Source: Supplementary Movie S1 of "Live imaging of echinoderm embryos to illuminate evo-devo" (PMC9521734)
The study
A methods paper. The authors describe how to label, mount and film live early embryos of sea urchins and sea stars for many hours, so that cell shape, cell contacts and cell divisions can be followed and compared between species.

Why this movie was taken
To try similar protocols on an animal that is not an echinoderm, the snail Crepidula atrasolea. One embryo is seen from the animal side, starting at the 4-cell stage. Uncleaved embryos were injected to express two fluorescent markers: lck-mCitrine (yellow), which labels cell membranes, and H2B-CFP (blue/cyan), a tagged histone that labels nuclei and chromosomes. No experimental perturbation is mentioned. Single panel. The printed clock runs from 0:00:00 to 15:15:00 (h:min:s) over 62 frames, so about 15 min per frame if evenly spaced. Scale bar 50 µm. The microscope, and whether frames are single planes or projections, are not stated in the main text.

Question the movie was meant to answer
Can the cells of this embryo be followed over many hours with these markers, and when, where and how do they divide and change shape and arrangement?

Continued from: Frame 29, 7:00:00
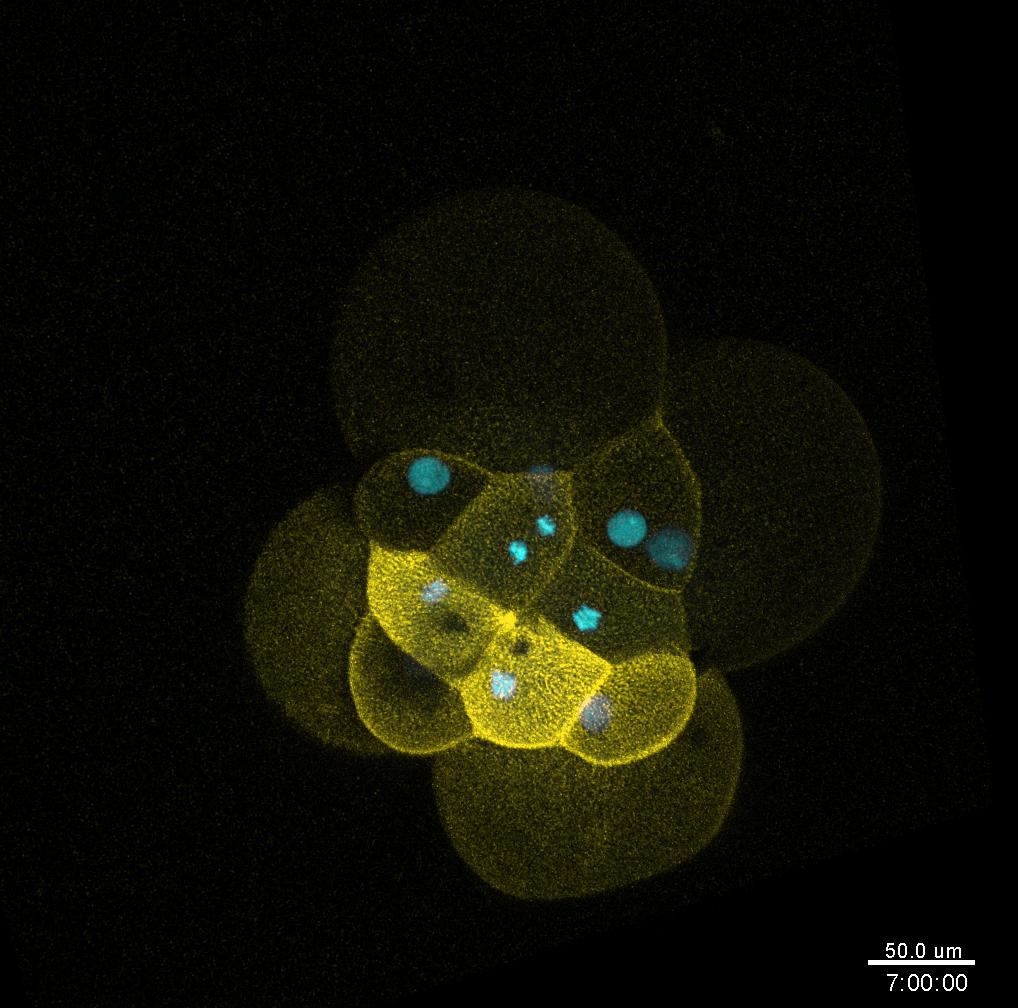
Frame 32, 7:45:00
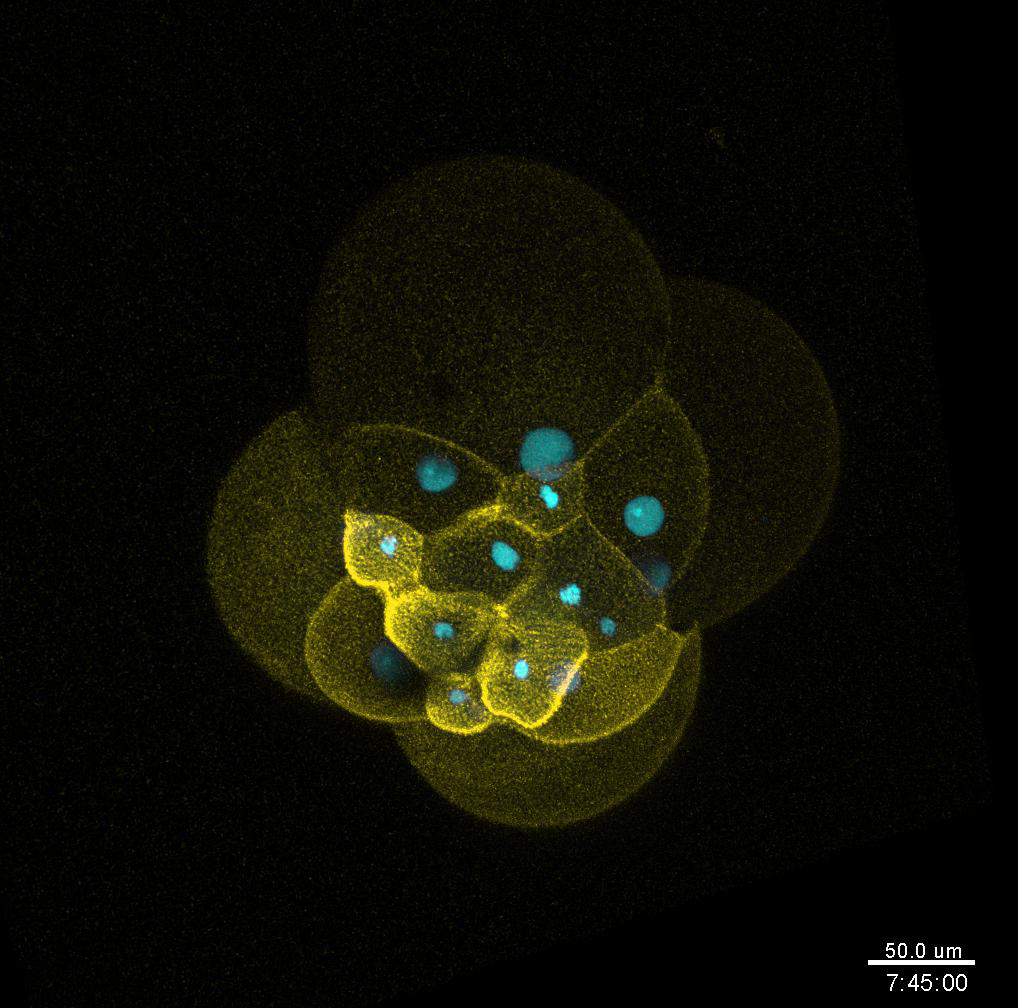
The first-quartet micromeres are dividing unequally, raising the embryo to 15 cells with the 16th on the way. Each completed division leaves a larger inner daughter (1q¹) and a small outer one (1q²), roughly 30–35 µm across. In other spiralians the 1q² cells typically give rise to the primary trochoblasts; in *Crepidula fornicata* these "turret cells" stop dividing at birth and do not contribute to the definitive prototroch (PMC5603038). The leading weakly labelled micromere was partitioned by 7:15, and the strongly labelled pair by 7:30. The last reached anaphase only at 7:45, about 45 min behind its neighbour. In all four, the outer chromosomes or daughter lie clockwise of the inner set, confirming sinistral tilt; spindles displaced outward probably create the size difference.

Inner daughters rounded up, then flattened against neighbours as mitotic tension probably fell. The leader's inner nucleus is swelling while its small sister's H2B stays compact, so nuclear re-formation is uneven. Second-quartet nuclei remain in interphase. One macromere nucleus now emerges, large and round, beyond the cap. A dark lck-poor spot persists after cytokinesis, weakening my spindle-pole reading.

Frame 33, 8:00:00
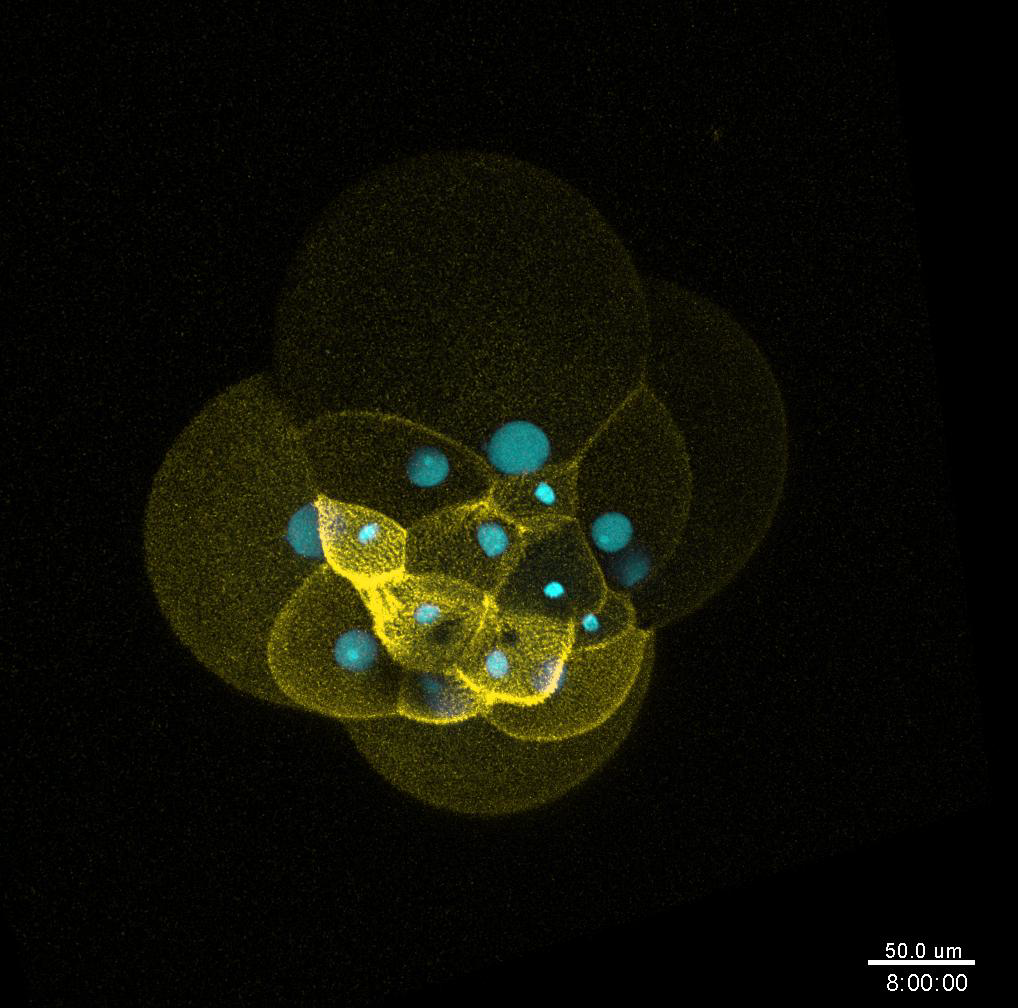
The embryo reaches the 16-cell arrangement as the last first-quartet micromere divides unequally. An lck-marked border now separates its larger inner daughter from a small turret cell. Both H2B masses remain compact, while the sister lineage's inner nucleus has swollen to about 14–15 µm, so the roughly 45 min lag persists.

The older daughters are settling back among their neighbours. Strongly labelled turret cells lose their rounded outlines, one drawing out a pointed corner between second-quartet cells. Falling mitotic tension and renewed adhesion probably drive this. Dense lck striations where that turret cell meets the inner daughter beside it look like folded membrane, perhaps surplus left after cytokinesis.

One macromere nucleus reaches about 27 µm, close to the maximum before second-quartet budding, suggesting late interphase. Another appears beside a turret cell. Lck-poor spots flank the strongly labelled inner daughters' shared border; their position animal to the nuclei could mark inherited centrosomes, but organelles or surface pits remain possible.

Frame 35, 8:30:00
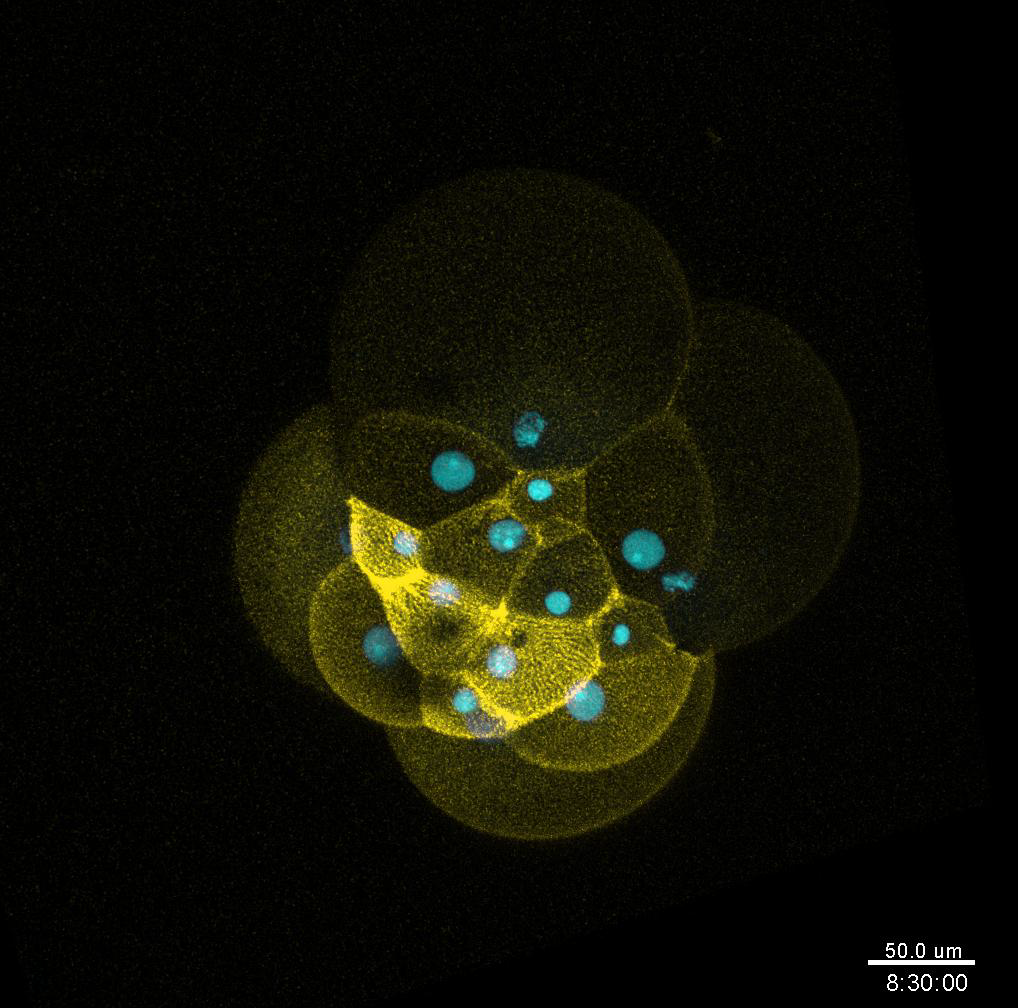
The macromeres are entering mitosis again, presumably to bud the third micromere quartet, and the weakly labelled pair leads once more. One nucleus, about 27 µm across at 8:00, has condensed into a thread-like cluster of roughly 16 µm; its neighbour, still round at 8:15, now holds an irregular bar, probably chromosomes congressing toward a plate. Faint H2B haze around these chromosomes probably reflects unincorporated histone released by nuclear envelope breakdown. The strongly labelled pair is harder to stage: one nucleus is largely hidden, the other is deep and faint. No lobes have formed, so the expected return to dextral tilt is untested. The macromere now forming a bar was also among the first to condense at 1:15 and 5:00, so its cycle lasts roughly 3.5 h.

The micromeres run on a different clock. Second-quartet nuclei remain round, while the last-divided inner daughter's H2B has expanded from about 9 to 12 µm, indicating nuclear re-formation. Its turret sister remains more compact. The whole embryo has shifted and probably rolled, covering more of one macromere, so small changes in overlap are not clear evidence of cell movement.

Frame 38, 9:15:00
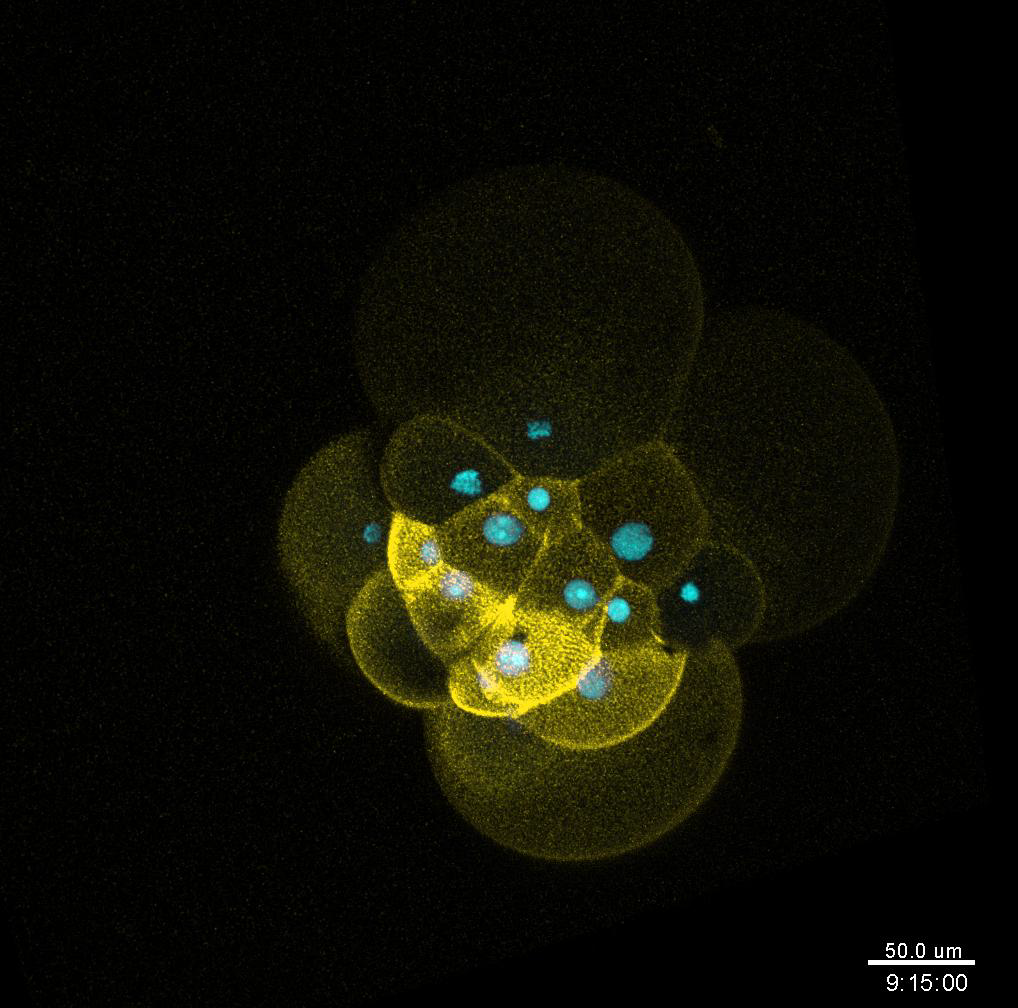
The embryo is starting to bud its third micromere quartet, carrying it beyond 16 cells. The weakly labelled macromere that aligned its chromosomes first now extends a clear, lck-outlined lobe about 50 µm across with a compact H2B mass inside. The lobe sits clockwise of the second-quartet micromere from the same macromere, as expected for the return to dextral tilt, although its sister chromosomes and abscission are not visible. The other weakly labelled macromere has just tightened its threads into a bar, probably a metaphase plate, so this pair is no longer synchronous. Lobes first appeared near 2:00, 5:45 and 9:15, matching a macromere cycle of about 3.5 h.

The second quartet is also entering mitosis: one round nucleus has collapsed into clumped chromosomes as its cell rounded. A neighbour rounds while its nucleus drops from view, and the turret cell between them loses its pointed corner, probably from their cortical tension.

The last-divided inner daughter is in interphase, its nucleus enlarged to about 16 µm and its border straightened.

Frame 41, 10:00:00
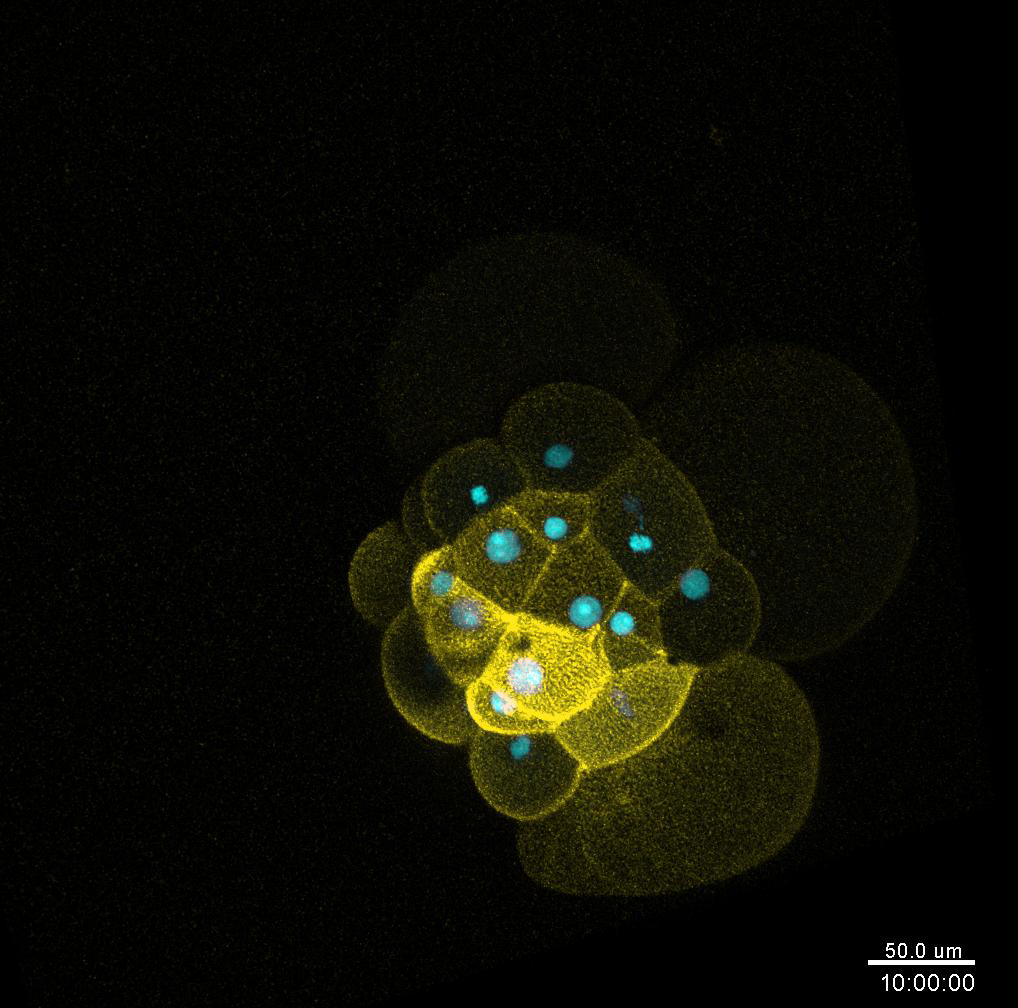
The embryo completes its third micromere quartet (3a–3d), reaching 20 cells, and the second quartet is dividing toward 24. The other weakly labelled macromere and one strongly labelled macromere had lobes by 9:30; the last followed by 9:45, about 30 min behind the leader. Each new micromere sits clockwise of its macromere's presumed second-quartet daughter, supporting dextral tilt in all four lineages. Three visible third-quartet nuclei are enlarging, as expected on entering interphase. Lck strands again fan across macromeres near the new bases, strengthening their link to each budding division.

The second-quartet cell beside the first-formed third-quartet micromere condensed by 9:30, aligned its chromosomes by 9:45 and is now in anaphase, its sets about 18 µm apart and one fainter, probably deeper. A thin H2B thread between them may be lagging chromatin. A strongly labelled one holds a metaphase-like bar. The earliest to condense now has one compact mass and an overlapping contour, suggesting a deeper sister.

First-quartet inner and turret cells stay in interphase, confirming separate quartet clocks.

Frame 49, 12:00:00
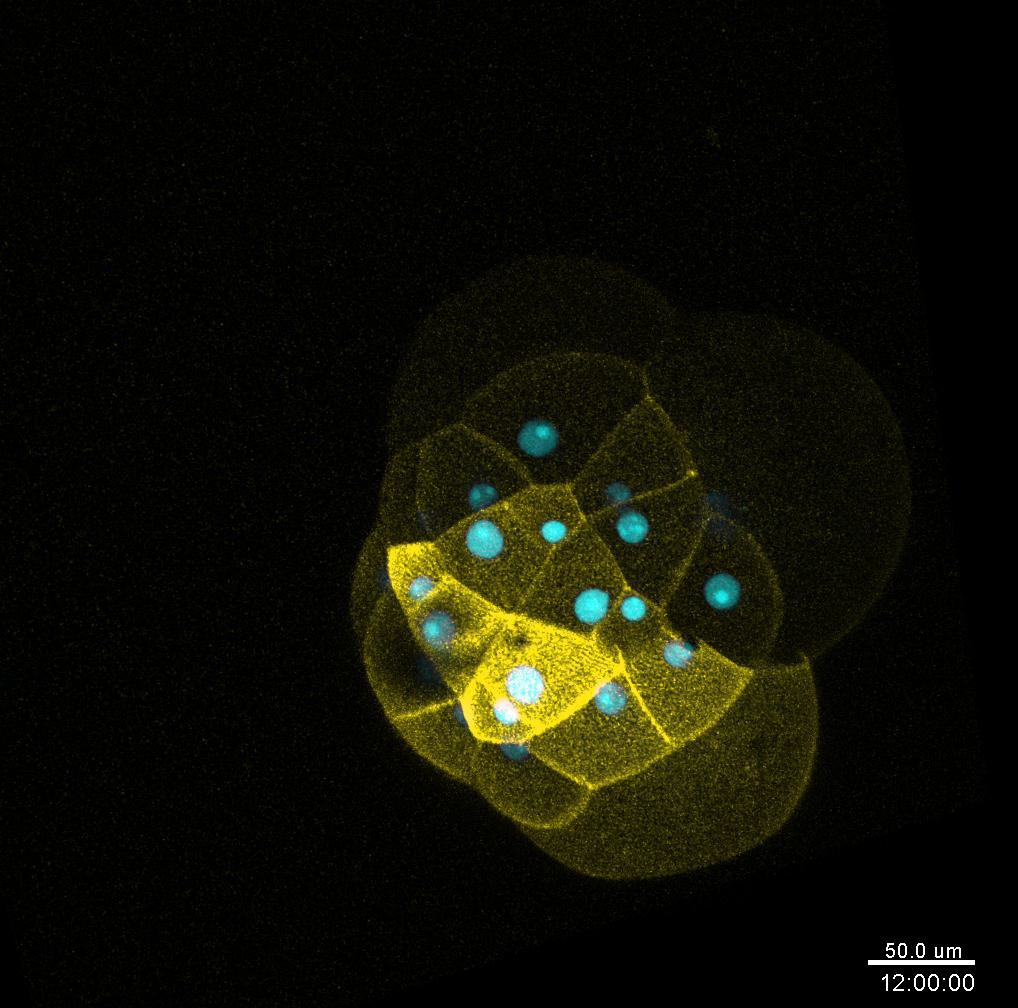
The second quartet finishes dividing and the embryo, now 24 cells by its lck outlines, settles into a shared interphase. The leading cell was split by 10:15, and by then the strongly labelled lineage beside the rounding turret cells had also split into two lobes. The other strongly labelled cell, whose bar was indeed metaphase, reached anaphase by 10:15 and had two rounded daughters by 10:30. The earliest cell to condense shows one re-forming nucleus and a second outlined daughter beside it, whose own chromatin is faint and probably deep. In all four lineages one daughter lies counterclockwise of its sister, fitting dextral tilt. Visible daughters look broadly similar in size, unlike the turret divisions.

From 11:00 no visible nucleus is mitotic. Third-quartet nuclei swell from about 11–14 µm at 10:00 to 16–17 µm. The micromeres flatten into straight-sided neighbours, their cap spreads, and the macromere furrows become shallower, probably through relaxed cortices and stronger adhesion. A strongly labelled turret cell regains its corner, supporting deformation by its mitotic neighbours. In other *Crepidula* work, specifying the organizing D quadrant depends on first-quartet cells (PMC10730015); the closer packing seen here would favour such contacts, but signalling is not visible.

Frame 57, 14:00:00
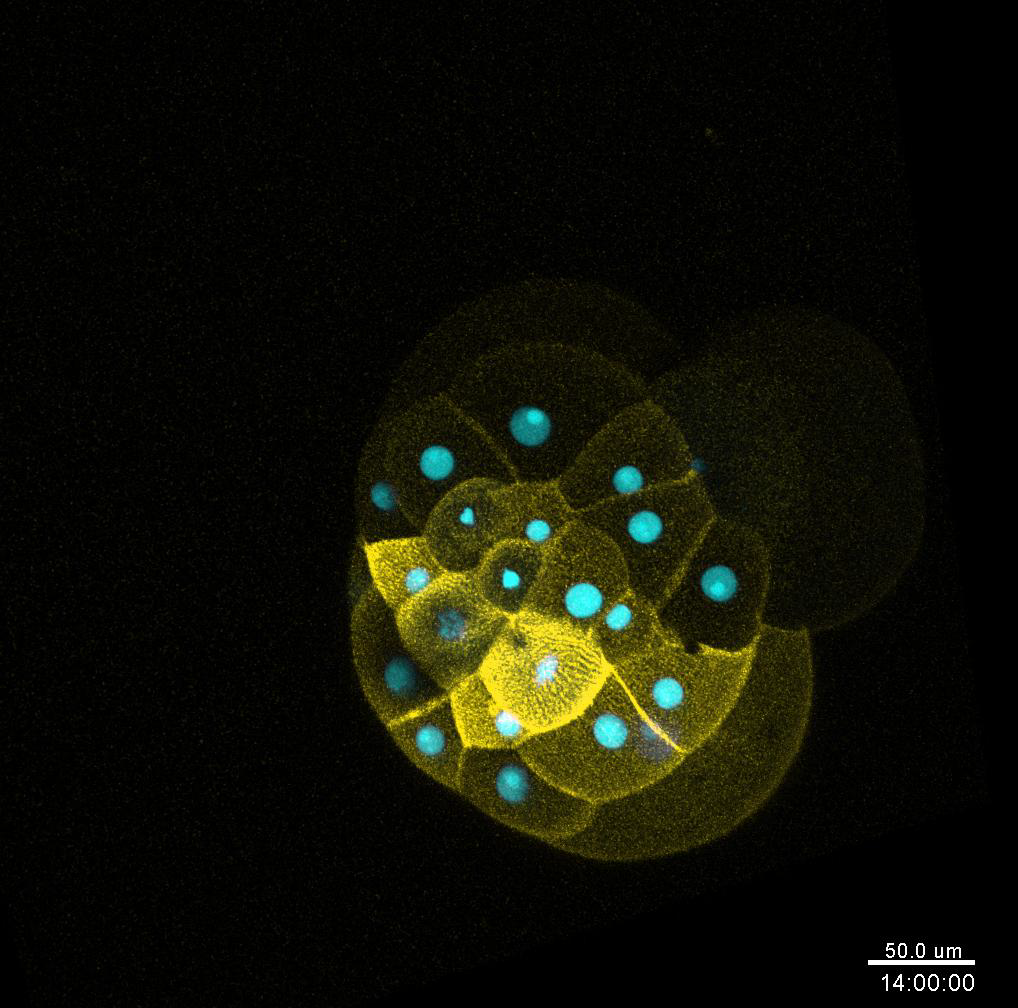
The shared pause ends as the first-quartet inner daughters (1a¹–1d¹) re-enter mitosis, and one macromere does so alone among those visible. One weakly labelled inner cell leads: its chromosomes clump by 12:45, form a bar by 13:15 and have separated by 13:45. Two rounded, lck-outlined daughters now hold compact H2B masses. The daughter nearer the animal pole is smaller, and its sister lies outward and counterclockwise, fitting dextral tilt. Both strongly labelled cells round up and lose their smooth nuclei by 13:45, about an hour behind. Lck striations radiate around one cell's chromosomes, perhaps as cortical folds or aster-aligned membrane. The fourth inner daughter keeps a round nucleus. Turret cells and visible second- and third-quartet nuclei stay in interphase, so the pause is released lineage by lineage.

A weakly labelled macromere's nucleus, about 26 µm across, surfaces at 12:15–12:45, then gives way at 13:00 to a diffuse H2B haze in its animal cytoplasm. Condensed chromatin sits within the haze at 13:15–13:30, and a compact mass lies beside the second-quartet cells by 14:00 as the cell bulges. This sequence indicates nuclear envelope breakdown and mitosis. In *C. fornicata*, 3D protrudes just before its early division into mesentoblast 4d, while 3A–3C wait hours (PMC3724503). The visible strongly labelled macromere shows no such bulge, and a large, faint nucleus beneath its second-quartet cells, probably its own, stays intact.

